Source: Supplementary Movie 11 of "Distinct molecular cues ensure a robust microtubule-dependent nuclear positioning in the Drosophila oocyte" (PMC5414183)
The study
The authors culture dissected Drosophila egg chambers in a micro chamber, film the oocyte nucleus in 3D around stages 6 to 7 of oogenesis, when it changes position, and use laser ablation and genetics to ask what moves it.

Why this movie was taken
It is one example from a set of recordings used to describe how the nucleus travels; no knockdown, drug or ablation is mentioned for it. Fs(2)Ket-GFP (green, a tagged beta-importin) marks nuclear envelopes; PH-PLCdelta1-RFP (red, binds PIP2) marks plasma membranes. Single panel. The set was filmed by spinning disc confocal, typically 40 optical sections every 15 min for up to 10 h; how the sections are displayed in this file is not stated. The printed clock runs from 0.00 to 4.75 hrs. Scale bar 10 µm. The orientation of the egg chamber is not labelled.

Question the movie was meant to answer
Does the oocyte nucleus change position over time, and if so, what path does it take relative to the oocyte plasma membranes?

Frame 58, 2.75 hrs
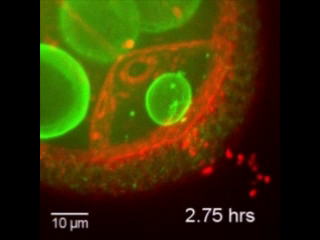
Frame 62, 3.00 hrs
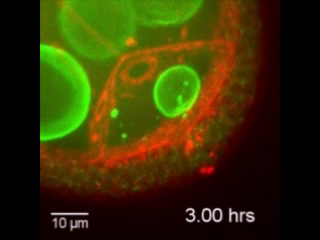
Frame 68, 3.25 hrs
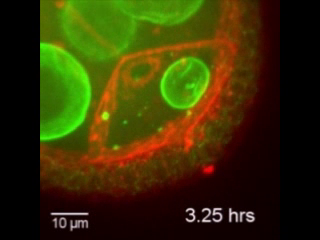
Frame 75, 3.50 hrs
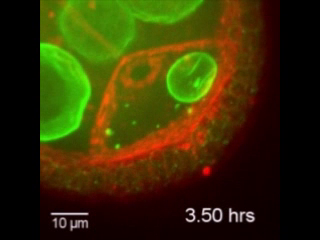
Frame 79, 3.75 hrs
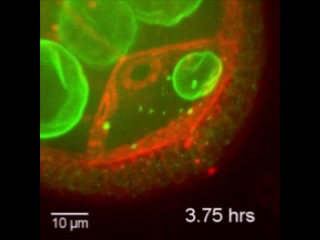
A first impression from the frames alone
A Ket-GFP patch rides with the nucleus through the fast run and is lost as it stops. A compact patch overlies the nucleus at 2.75 hrs and is still there at 3.00, 3.25, 3.50 and 3.75 hrs. It stays within a few micrometres of the nuclear centre while the nucleus travels roughly 9 µm, and it is no longer distinct at 4.00 hrs when the nucleus has almost stopped. The summary says the bodies kept no stable association with the nucleus; that holds for the loose puncta but probably not for this patch. Inference: material on the upper or lower nuclear face (annulate lamellae, or a membrane cap near a microtubule-organising site) may be coupled to the nucleus only while it moves. A fold, an intranuclear aggregate, or different bodies passing over the nucleus could look the same.

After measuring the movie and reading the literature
Bright patch on a moving nucleus: coupling unproven
A bright patch over one travelling fly oocyte nucleus turns out to be a mixture of small bodies and a lasting envelope wrinkle, and the movies do not show that anything holds on to the nucleus only while it moves.

The two tests that would decide this cannot be run: depth (one flattened view) and identity at short intervals (15 min sampling). What follows concerns one nucleus and one run.

As the nucleus slides along the lateral membrane, a compact Ket-GFP spot overlies it at 5 of 5 claimed points (2.75-3.75 h) and is gone at 4.00 h, as the nuclear step falls to 0.76 and then 0.22 µm. This is not noise or saturation. But the patch is composite. Two spots coexist at two of the five points, spots are already present at 2.25 and 2.50 h, and a sheet and ridge of envelope signal grow beside them and persist to the end. That part is not lost on stopping.

Whether one body rides along is unresolved. The linked spot covers 7.6 µm net against 10.1 µm for the nucleus, shifts 1.2-2.1 µm per step relative to it and lags in the last interval. The ridge shifts 0.6-0.8 µm in the two run intervals that could be matched, a modest difference. The path is short for one random body (p=0.007), less so with two candidates (p=0.06), and shuffling the time order gives equally short paths 60% of the time.

Other movies do not show motion-only coupling (0 of 5). In Movie 10 a compact spot is present after 1 of 4 steps of 2 µm or more and 6 of 8 smaller ones. Movie 12 has clear spots at its last two points, after slowing. In Movie 14 a large body overlies the nucleus and a similar one is beside it 20 min later.

Evidence against my reading: in the main movie spots occur at 7 of 7 points from 2.25 to 3.75 h and 0 of 4 later, and a rough puncta-density estimate predicts overlap before the run, where none was seen, and little during it. Pure chance overlap is therefore a poor account. A body sliding on the face plus a fold remains the best single explanation, at about 50%; transient attachment or drag takes about 27% and a fold tip about 18%.

The source paper appears to picture this cell in Fig. 3c without comment and shows similar bodies, undescribed, in Supplementary Figs 2 and 3. Pore-protein deposits in Drosophila ooplasm are known (PMC12934936); that these bodies are such deposits is inference. What is left as new is small: such bodies over a migrating nucleus for several points in one recording.

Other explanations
1. Temporary attachment or drag of a body on the nuclear face (~27%; release timed to stopping is a narrower claim, ~17%). FOR: confined positions over 5 of 5 points, p=0.007 single-body null, 7 of 7 versus 0 of 4 timing, and the failed chance-overlap prediction. AGAINST: p=0.06 with two candidates, shuffled order no worse (60%), lag in the last interval, and Movie 10 with spots after 1 of 4 large steps but 6 of 8 small ones. n=1 run.
2. Tip of a fold or invagination seen face-on (~18%). FOR: the lower spot adjoins the sheet at the cortex-facing rim, especially at 2.75-3.50 h, and folds occur in other movies. AGAINST: at 3.75 h the spot is separate from the sheet, and the upper spot at 2.75-3.00 h is isolated.
3. Intranuclear aggregate (~5%). FOR: always inside the outline. AGAINST: similar bodies lie outside it; depth unreadable.
4. Noise, saturation or splicing: excluded. Change of displayed depth: cannot be excluded and could alter when any of 1-3 becomes visible; the nuclear outline area stayed at 132-143 µm².

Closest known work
Nearest outside paper opened: PMC12934936 (2026 preprint, passages): nuclear pore components in Drosophila ooplasm, interpreted as annulate lamellae, and mAb414-positive puncta in prophase I-arrested oocytes, some about 4 µm and Lamp1-associated. Same: cytoplasmic pore-protein bodies. Differs: no live tracking and no nuclear migration in the passages read; that our bodies are the same thing is untested.
PMC5414183 (source, opened): pictures this cell and measures envelope indentation; does not describe the patch.
PMC4967450 (passages): annulate lamellae insert into the envelope in fly embryos; different stage.
PMC10308366 (search opening only): nucleoporin foci in C. elegans oocytes.
Left as new: only that such bodies overlie a migrating nucleus for several time points in one recording. No paper in five searches reported it; the search covers titles and abstracts only.

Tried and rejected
First fit used wrong seeds (discarded; redone). Movie 10 tracking failed from frame 69 and was redone with manual seeds; elongated or rim peaks below roundness 0.6 were excluded, a threshold chosen after seeing the data, and steps include chamber drift and skipped clock points.
My earlier contrast with a 'stable ridge' used only points after the nucleus stopped: with peak positions the ridge shifted 1.46 and 1.30 µm during the run, like the spot. Image matching gives 0.81 and 0.60 µm in those intervals, up to 1.21 µm later, so the contrast is modest.
My earlier Movie 10 claim ('absent in two of its fastest steps') left out a 2.22 µm step with a compact spot; the full count is 1 of 4.
Tests that went against my reading: chance overlap and the 7 of 7 / 0 of 4 timing. Shuffled-order test: no evidence for tracking one body.

